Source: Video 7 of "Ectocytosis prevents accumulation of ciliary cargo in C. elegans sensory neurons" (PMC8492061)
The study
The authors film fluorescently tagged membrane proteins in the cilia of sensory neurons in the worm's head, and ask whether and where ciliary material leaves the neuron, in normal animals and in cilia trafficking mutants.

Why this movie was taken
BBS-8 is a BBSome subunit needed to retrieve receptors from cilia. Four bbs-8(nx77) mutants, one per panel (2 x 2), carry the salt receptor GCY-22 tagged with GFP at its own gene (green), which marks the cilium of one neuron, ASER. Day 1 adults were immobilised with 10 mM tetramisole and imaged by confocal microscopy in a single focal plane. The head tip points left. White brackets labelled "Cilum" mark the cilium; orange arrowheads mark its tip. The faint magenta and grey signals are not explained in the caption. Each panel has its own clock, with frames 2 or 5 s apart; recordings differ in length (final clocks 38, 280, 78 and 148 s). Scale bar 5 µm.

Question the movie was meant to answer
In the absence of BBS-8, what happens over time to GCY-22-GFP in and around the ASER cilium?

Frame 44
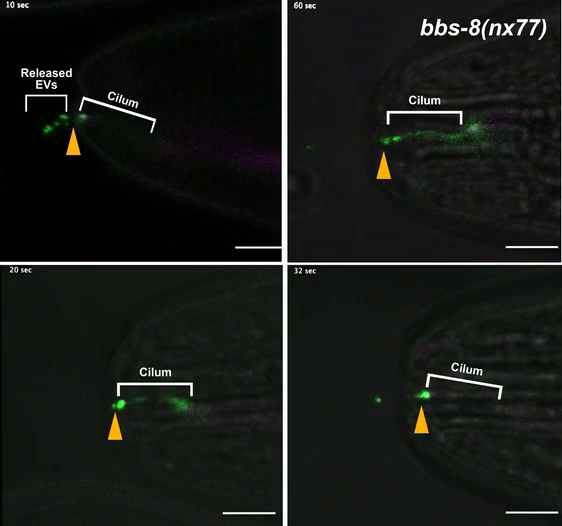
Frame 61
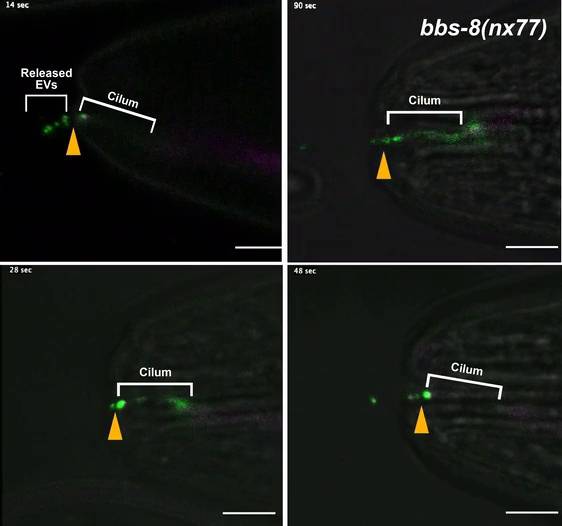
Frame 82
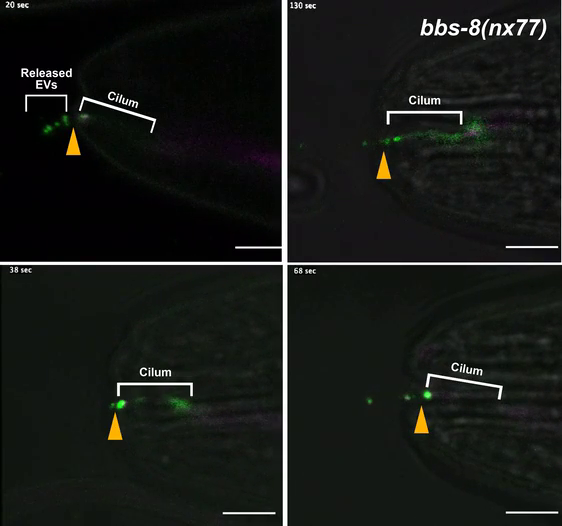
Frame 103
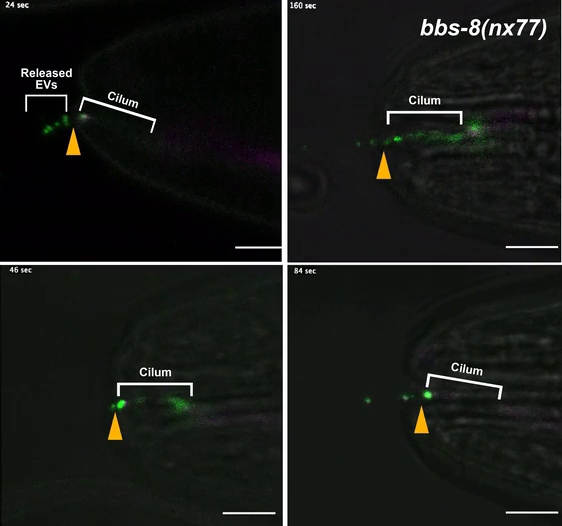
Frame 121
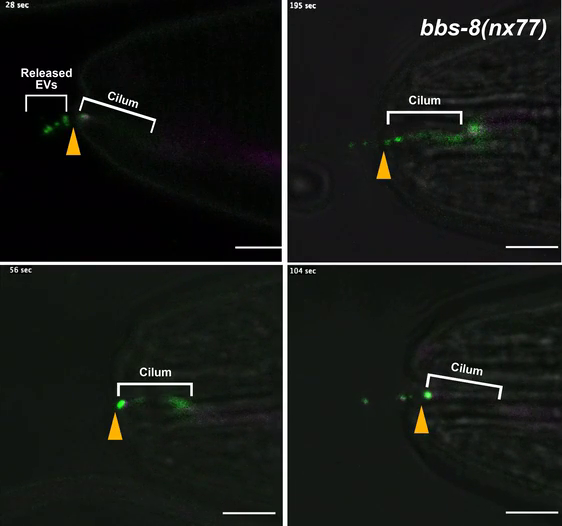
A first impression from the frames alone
One BBS-8-deficient cilium puts out two receptor-bearing puncta in succession within about 100 s, through a beaded extension. Seen: the two-part tip is stable until about 75 s. By 85 s a punctum lies ahead of it with faint receptor between, and the distal tip domain dims. The punctum separates between about 100 and 130 s. A second appears in the gap by 145 s and is clear of the tip by 160 s. Both then move outward with nearly constant spacing. Inference: a membrane tubule extends, beads and breaks, and the same site is used again. This suggests a repeating release process rather than a single rupture. Membrane scission is not resolved, and EVs already lined up in the pore could look similar.

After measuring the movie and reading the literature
One mutant cilium sheds two membrane beads successively
In one of four filmed worms lacking the cilia-retrieval protein BBS-8, a sensory cilium stretched at its tip and put out two receptor-bearing beads about a minute apart while the tip lost fluorescence, which is the sequential shedding the source paper already describes.

First, what failed or could not be tested. A separate step of tip loss for the second punctum is not supported. Scission, a single membrane tubule, reuse of one site and dependence on BBS-8 cannot be tested in this single-plane movie, which has no wild-type GCY-22-GFP counterpart.

The observation itself is real. In the second of four bbs-8 animals the tip develops a forward shoulder at 70-75 s, and by 85 s a punctum lies 1.2 µm ahead. Signal between punctum and tip is well above background while the punctum's outer flank is at background, so this bridge is not blur. It fades from about 11 to 3 grey levels between 90 and 135 s. A second punctum is faint at 130 s and clear at 145 s. Both then travel at about 0.02 µm/s, 1.38 ± 0.10 µm apart.

Tip signal, divided by that of the neighbouring proximal spot, supports the tip as the source. It is 0.93 until 75 s, drops abruptly to 0.72 at 85 s, then declines gradually to about 0.43 by 145-165 s and levels off. Total signal is nearly conserved when the first punctum appears, but falls when the second does. The tip's own peak was already dimming before release. The case is thus good for the first punctum and weaker for the second.

Two well separated puncta occur in 1 of 4 animals; a beaded extension in 2 of 4; some tip loss in 4 of 4. Apical release is also visible in a wild-type background with another marker, while six sampled frames of a wild-type ASER movie, focused on the ciliary base, show no apical beads. The claim therefore stays with these bbs-8 animals. One interval cannot establish a repeating process; one long pearling extension would look alike.

The transmitted head image slides about 1.8 µm relative to the cilium during this recording, and the authors used StackReg. Distances to the nose are unreliable and mechanical pulling is not excluded, although the one correlation test was not significant.

The source paper already reports ectosomes shed continuously and sequentially from this tip, attached or separated, with variable cilium length, and plots more apical events in bbs-8. Similar tip foci and ectocytosis are known in BBSome-deficient mouse cells. What remains is timing and spacing from one animal.

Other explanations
1. Pre-existing pore EVs entering the single plane (about 10%). For: one plane; an older punctum was already outside; P2 lacks its own tip step and signal budget. Against, for P1: bridge, and abrupt tip loss with near conservation.
2. EVs already attached at the tip, pushed or pulled out as a file, so budding itself is not seen (about 25%, overlapping the best explanation). For: equal speeds and constant spacing; the transmitted head image slides about 18 px (1.8 µm) against about 3 px for the cilium in this animal, and about 8.5 px in the bottom-right animal from near its release. Against: the oldest punctum moves when the body barely does and stops while it continues; bottom-right increments do not correlate significantly (Spearman 0.25, p=0.12), which is a weak test.
3. Bleaching or focus drift as main cause of tip dimming (about 5%): the adjacent proximal spot lacks the fall, though a tilt in focus confined to the tip is not excluded.
4. Registration. StackReg was used and the transmitted image moves against the ASER signals, so distance to the nose is unreliable; puncta and cilium share one channel.

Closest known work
Nearest: PMC8492061 (source, opened): same movie, same conclusion of sequential apical release. Left as new: only numbers from one animal (interval about 55-60 s, bridge lifetime about 50 s, 1.38 µm spacing, tip loss).
PMC11724091 (opened): Bbs4-/- mouse fibroblasts, GPR161 tip foci followed by ectocytosis, imaged every 1 min; mammalian, actin/CDC42 focus, no paired beads in the passages read.
PMC7043889 (opened): BBSome loss causes excess and ectopic EVs in C. elegans; no time-lapse of tip release in the passages read.
PMC12633741 (opened) and PMC9829181 (opened): male cilia-tip EVs, mainly counted; successive buds from one tip not followed in the passages read.
Nager et al. 2017 is cited by the source, not opened.

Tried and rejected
Stepwise 'packet' loss for each punctum: tested in a check and not supported for P2 (step plus ramp beats two steps); my earlier wording is withdrawn.
Whole-panel drift as the cause of puncta motion: rejected relative to the cilium (tip about 3 px, P1 40 px).
Coupling of release to head movement: onset in the bottom-right animal is suggestive, correlation not significant; not claimed.
P2 as leftover bridge material condensing: not favoured, because the gap was nearly empty at 135 s before P2 brightened, but not excluded.
First body-shift measurements contained fixed labels and returned zero; repeated with clean regions. First bottom-panel kymographs fell on arrowheads; redone. A check ended with an indexing error; the bottom-right part was redone in a check, the Video 8 kymograph was not.
Not possible here: volumetric imaging, membrane marker, wild-type GCY-22-GFP control, release-interval statistics.

